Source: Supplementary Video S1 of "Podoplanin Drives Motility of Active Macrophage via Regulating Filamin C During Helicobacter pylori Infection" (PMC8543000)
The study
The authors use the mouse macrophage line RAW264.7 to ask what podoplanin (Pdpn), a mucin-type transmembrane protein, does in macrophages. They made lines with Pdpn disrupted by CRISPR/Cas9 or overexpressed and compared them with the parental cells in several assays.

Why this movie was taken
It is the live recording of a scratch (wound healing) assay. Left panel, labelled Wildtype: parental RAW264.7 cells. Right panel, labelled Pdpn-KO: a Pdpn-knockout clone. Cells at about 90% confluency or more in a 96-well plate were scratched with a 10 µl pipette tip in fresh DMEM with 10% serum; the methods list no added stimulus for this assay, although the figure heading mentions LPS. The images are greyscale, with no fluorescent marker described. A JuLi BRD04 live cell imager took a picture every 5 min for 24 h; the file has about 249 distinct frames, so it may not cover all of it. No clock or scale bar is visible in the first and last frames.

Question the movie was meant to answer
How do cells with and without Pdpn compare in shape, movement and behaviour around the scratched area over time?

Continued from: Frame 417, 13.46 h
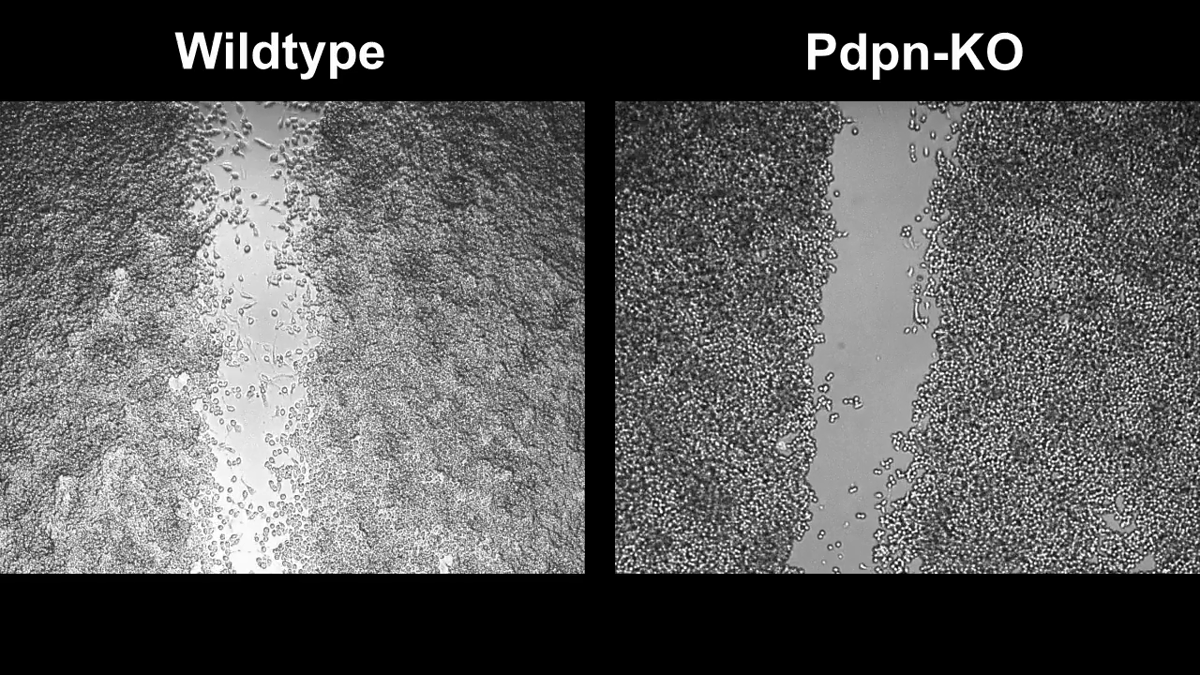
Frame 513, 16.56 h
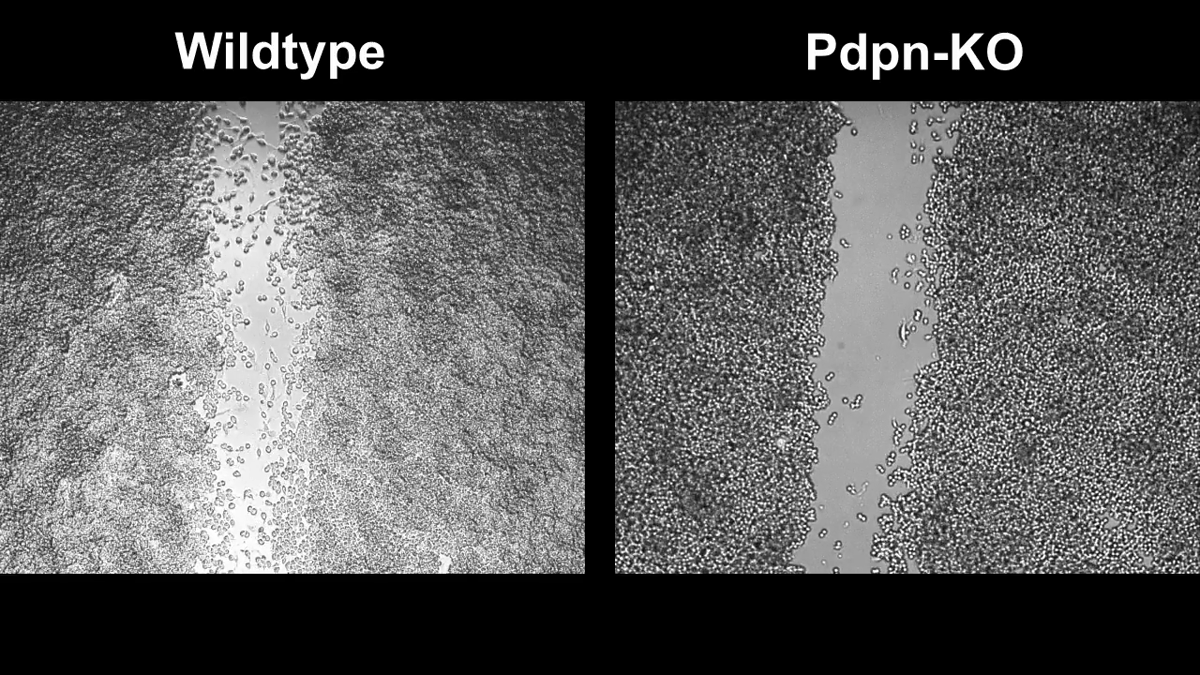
The wild-type macrophages are now bridging the gap as a loose population: scattered cells span it near the top, and the mid-gap strip gains cells but stays open. Forms still cycle, with broad, thin cells low in the strip from about 15 h and very long, slender processes in the upper gap by 16 h. The packed edge hardly advances and a small bay opens in the left margin, which fits cells leaving the crowd, with division a possible contributor.

Inside the left sheet, the large hole stays nearly clear until about 14.5 h, then cells occupy its middle by 15 h and leave only a narrow rim. Its smaller neighbour fades more gradually. Neighbours probably crawl in individually rather than drawing a contractile ring shut.

The knockout cells close openings deep in the right sheet too, and more sit loose beside the mid-right margin, some elongated. One unusually large cell there compacts by about 15 h, flattens broadly from 15.6 h and is a spindle by 16.4 h. Their gap now narrows a little faster, to about four fifths of its original open area, but few cells reach the centre, so the limit may lie partly in sustained travel after detachment.

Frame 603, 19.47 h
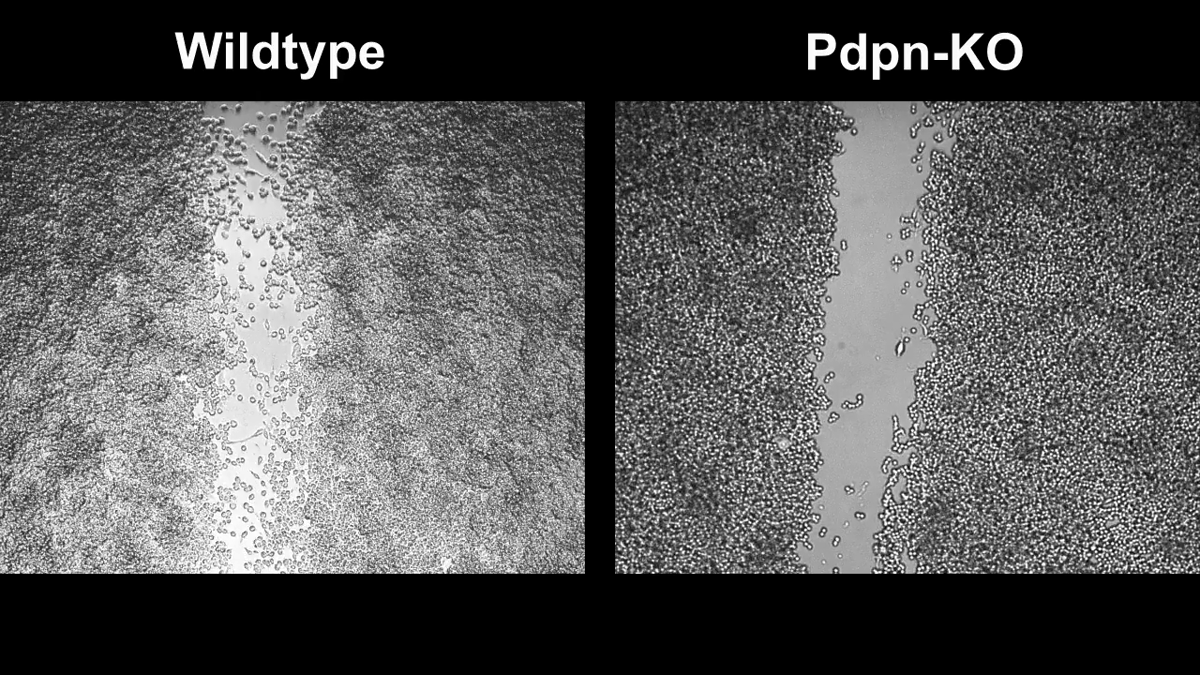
The wild-type macrophages keep exchanging places within the gap more than they advance its edges. Individuals crowd more closely low in the gap, but bare patches remain around mid-gap and one opens between cells higher up, so local occupancy rises without steady closure. Slender cells come and go in the upper gap, while a very long, curved process stretches across the lower mid-gap from about 18.9 h. That fits continuing extension and retraction, probably balancing actin-driven protrusion against adhesion and contraction. In the left sheet, the rim left around cells in the old hole shrinks to a small slit, mostly by 18.5 h, as neighbours finish filling it.

The large knockout cell beside the right margin, two to three times the area of the small round cells touching it, rounds into a bright sphere by about 17.3 h. It stays round until 18.5 h, then flattens at 18.7 h and is elongated again by 19.3 h, almost in place, without separating into daughters. This could be a failed division, with mitotic rounding but no cytokinesis, or a cycle of contraction and respreading; the images cannot decide. Most loose neighbours also stay near that margin, supporting a limit on sustained travel rather than on shape change alone.

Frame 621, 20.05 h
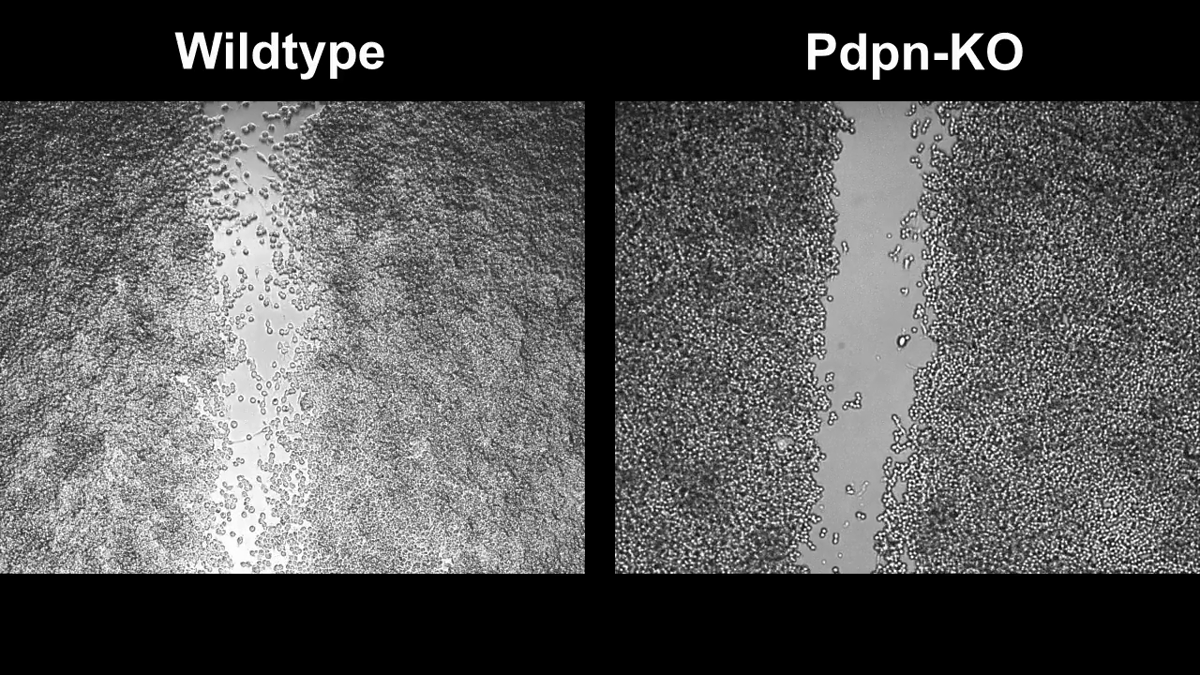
The wild-type macrophages keep remodelling locally, and over about half an hour neither population closes its gap. The very long, curved process in the lower mid-gap persists throughout and is still distinct at 20.05 h, so at least one extension has held for over an hour, which implies a firm attachment at its tip. Higher up, cells beside the right margin briefly surround a small clear space from about 19.7 h, and others shift into part of the bare patch that had opened there. The mid-gap patch stays largely empty, so neighbours trade positions rather than advance together.

The large knockout cell beside the right margin shortens from about 19.5 h and is rounded by 20.05 h, almost in place, for a second time within three hours. Its ability to contract is therefore intact. Repeated contraction without traction and renewed rounding for division both remain possible, and no daughters have separated yet. The knockout centre stays almost empty.

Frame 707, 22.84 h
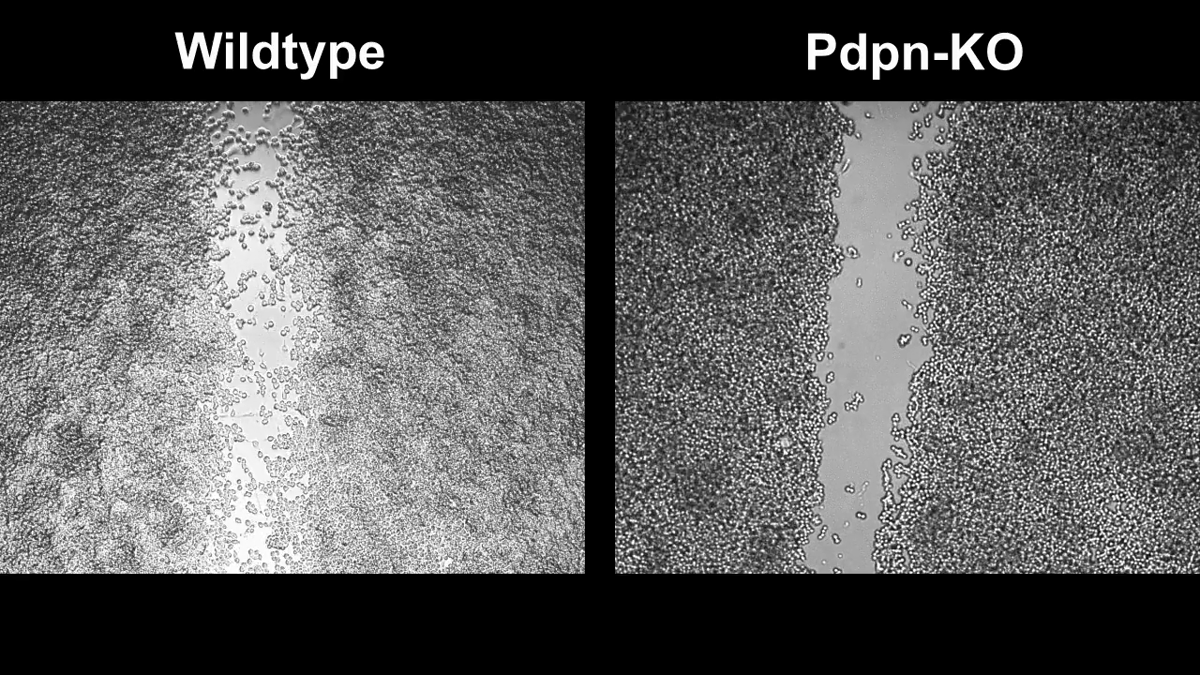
The wild-type macrophages are now mostly redistributing within the gap, with little further closure over nearly three hours. The small bays in the left margin shrink, mainly by about 21.9 h, as neighbours move in, and slender cells enter the edges of the mid-gap patch without filling it. The long process in the lower mid-gap holds until about 21.4 h, then shortens into a thick, elongated cell by 21.6 to 22 h; another stretches across higher up by 22.84 h. This near-balance suggests that cells wander and turn back about as often as they move inward, although crowding or late-culture conditions could also slow them.

The large knockout cell beside the right margin stays round for about two hours, then divides between 22.19 and 22.4 h into a cluster of three or more daughters; a small neighbour becomes a pair soon after. An oversized cell that rounds, respreads, then splits into several is probably polyploid, dividing on a multipolar spindle. Another knockout cell leaves the right-hand group at about 20.6 h and crosses most of the gap in an hour to join a pair beside the left margin. From there a cell sets out into the centre at 22.6 h. Sustained travel is thus possible but rare. The knockout gap now narrows slightly faster than the wild-type one, as its margins fill.

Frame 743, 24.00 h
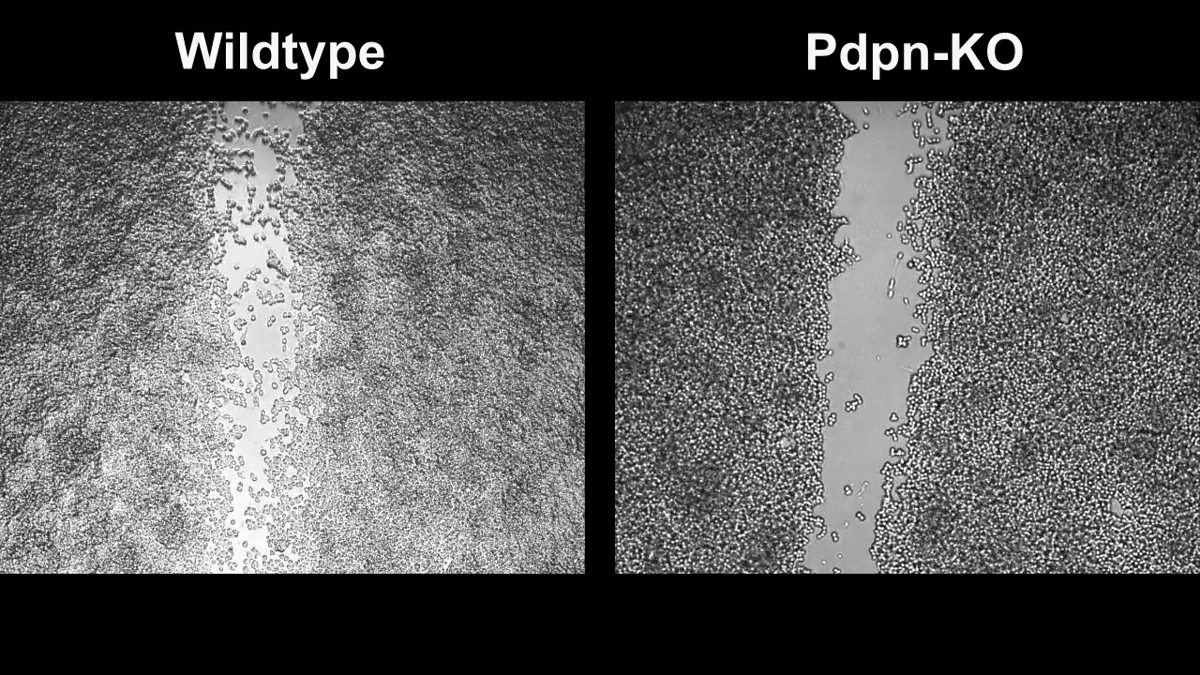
The wild-type macrophages end the recording still rearranging as individuals, with the gap colonised but not closed: about a fifth of its original open area remains. In the upper gap, scattered cells stay in short rows and small chains, already present by 22.4 h, and those near the right margin bunch into a dense clump, so the space between opens into a clear patch by 24.00 h. Local contacts, or shared retreat from bare substrate, probably produce these rows, but they do not advance as a unit. Cells also shift around the mid-gap patch without filling it. The long process seen there at 22.84 h is still visible at 23.03 h but not clear afterwards, which fits retraction or detachment.

A few knockout cells draw out into slender forms beside the mid-right margin, where from about 23.2 h cells move apart along a long, thin strand that still joins them at 24.00 h. At the upper left margin, cells gather into a projecting clump. They can therefore still polarise late, yet the centre stays almost empty and about two thirds of the open area remains. Overall, this clone's deficit looks like one of dispersal rather than complete immobility; linking it to Pdpn would need more clones or rescue.

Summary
Both populations are sheets of macrophages that repopulate a scratch mainly as individuals, probably through cycles of protrusion, adhesion and contraction rather than as connected sheets. From 0 to 1.36 h, wild-type edge and stranded cells change from compact to pointed or elongated while the gap stays wide; a few spread broadly from 0.65 h, often only briefly. From about 2 h the open area shrinks as cells loosen from the crowd and form fringes on both margins. Half is gone by 7.4 h, about 70% by 16.56 h and about 80% by 24.00 h, with little gain after about 18 h. The original packed edges move little at first, but the fringe slowly thickens until it is almost continuous with them. Knockout cells remain mostly round and close to their margins, and their gap hardly narrows before about 3 h. It then closes slowly and somewhat faster after about 13 h, losing about a third of its open area, mostly along the right margin, while its centre stays nearly empty. Knockout cells can elongate and flatten from about 2 h, and a few crawl far. Division is visible in several knockout cells (about 7, 9.2, 11 and 22.3 h) and probable in one wild-type cell (2.3 h), so it contributes to filling by an unmeasured amount.

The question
The movie answers the question partly. It clearly shows a difference between these two cultures: wild-type cells elongate early (1.36 h), invade from both sides (10.42 h) and occupy much of the gap (19.47 and 24.00 h), while knockout cells stay mostly compact and rarely enter the centre. The knockout limitation is in how many cells disperse, not complete immobility: slender cells line the right margin from about 2 to 7 h, and one cell crosses most of the gap between 20.6 and 21.7 h. The movie cannot assign this to Pdpn: it shows one clone and one field each, with differing focus and illumination and no rescue. In bone-marrow macrophages, Pdpn loss alone did not significantly alter scratch closure [PMC8215360], so the effect may depend on the cell or the clone. Nor can the movie separate adhesion, polarity, crawling and proliferation.

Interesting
First, knockout cells fill most of a large opening low in the right sheet between about 10 and 16 h, yet barely colonise the scratch. Crowding, division or neighbour contact may support local filling without dispersal. The filling is clear; the cause is uncertain. Nuclear tracking with and without a division blocker would test it.

Second, wild-type colonisation slows after about 16–19 h despite remaining space, while the knockout gap keeps narrowing. A general decline in culture conditions would be expected to slow both if the wells were alike, so wild-type cells may instead be wandering without direction. I am fairly confident of the slowing but not its cause. Tracking persistence before and after replacing medium, with division blocked, would help.

Third, an unusually large knockout cell rounds for over an hour from about 17.3 h and respreads undivided. It rounds again by 20.05 h, and about two hours later splits into three or more cells; another large one rounds and splits into several near 7 h. Failed cytokinesis or mitotic slippage followed by multipolar division, as described in heat-stressed cancer cells [PMC6721694], would explain the sequence. The divisions are clear, but with so few examples any link to Pdpn is a guess. Imaging labelled chromosomes and actin in several clones, parental cells and a Pdpn rescue would test it.

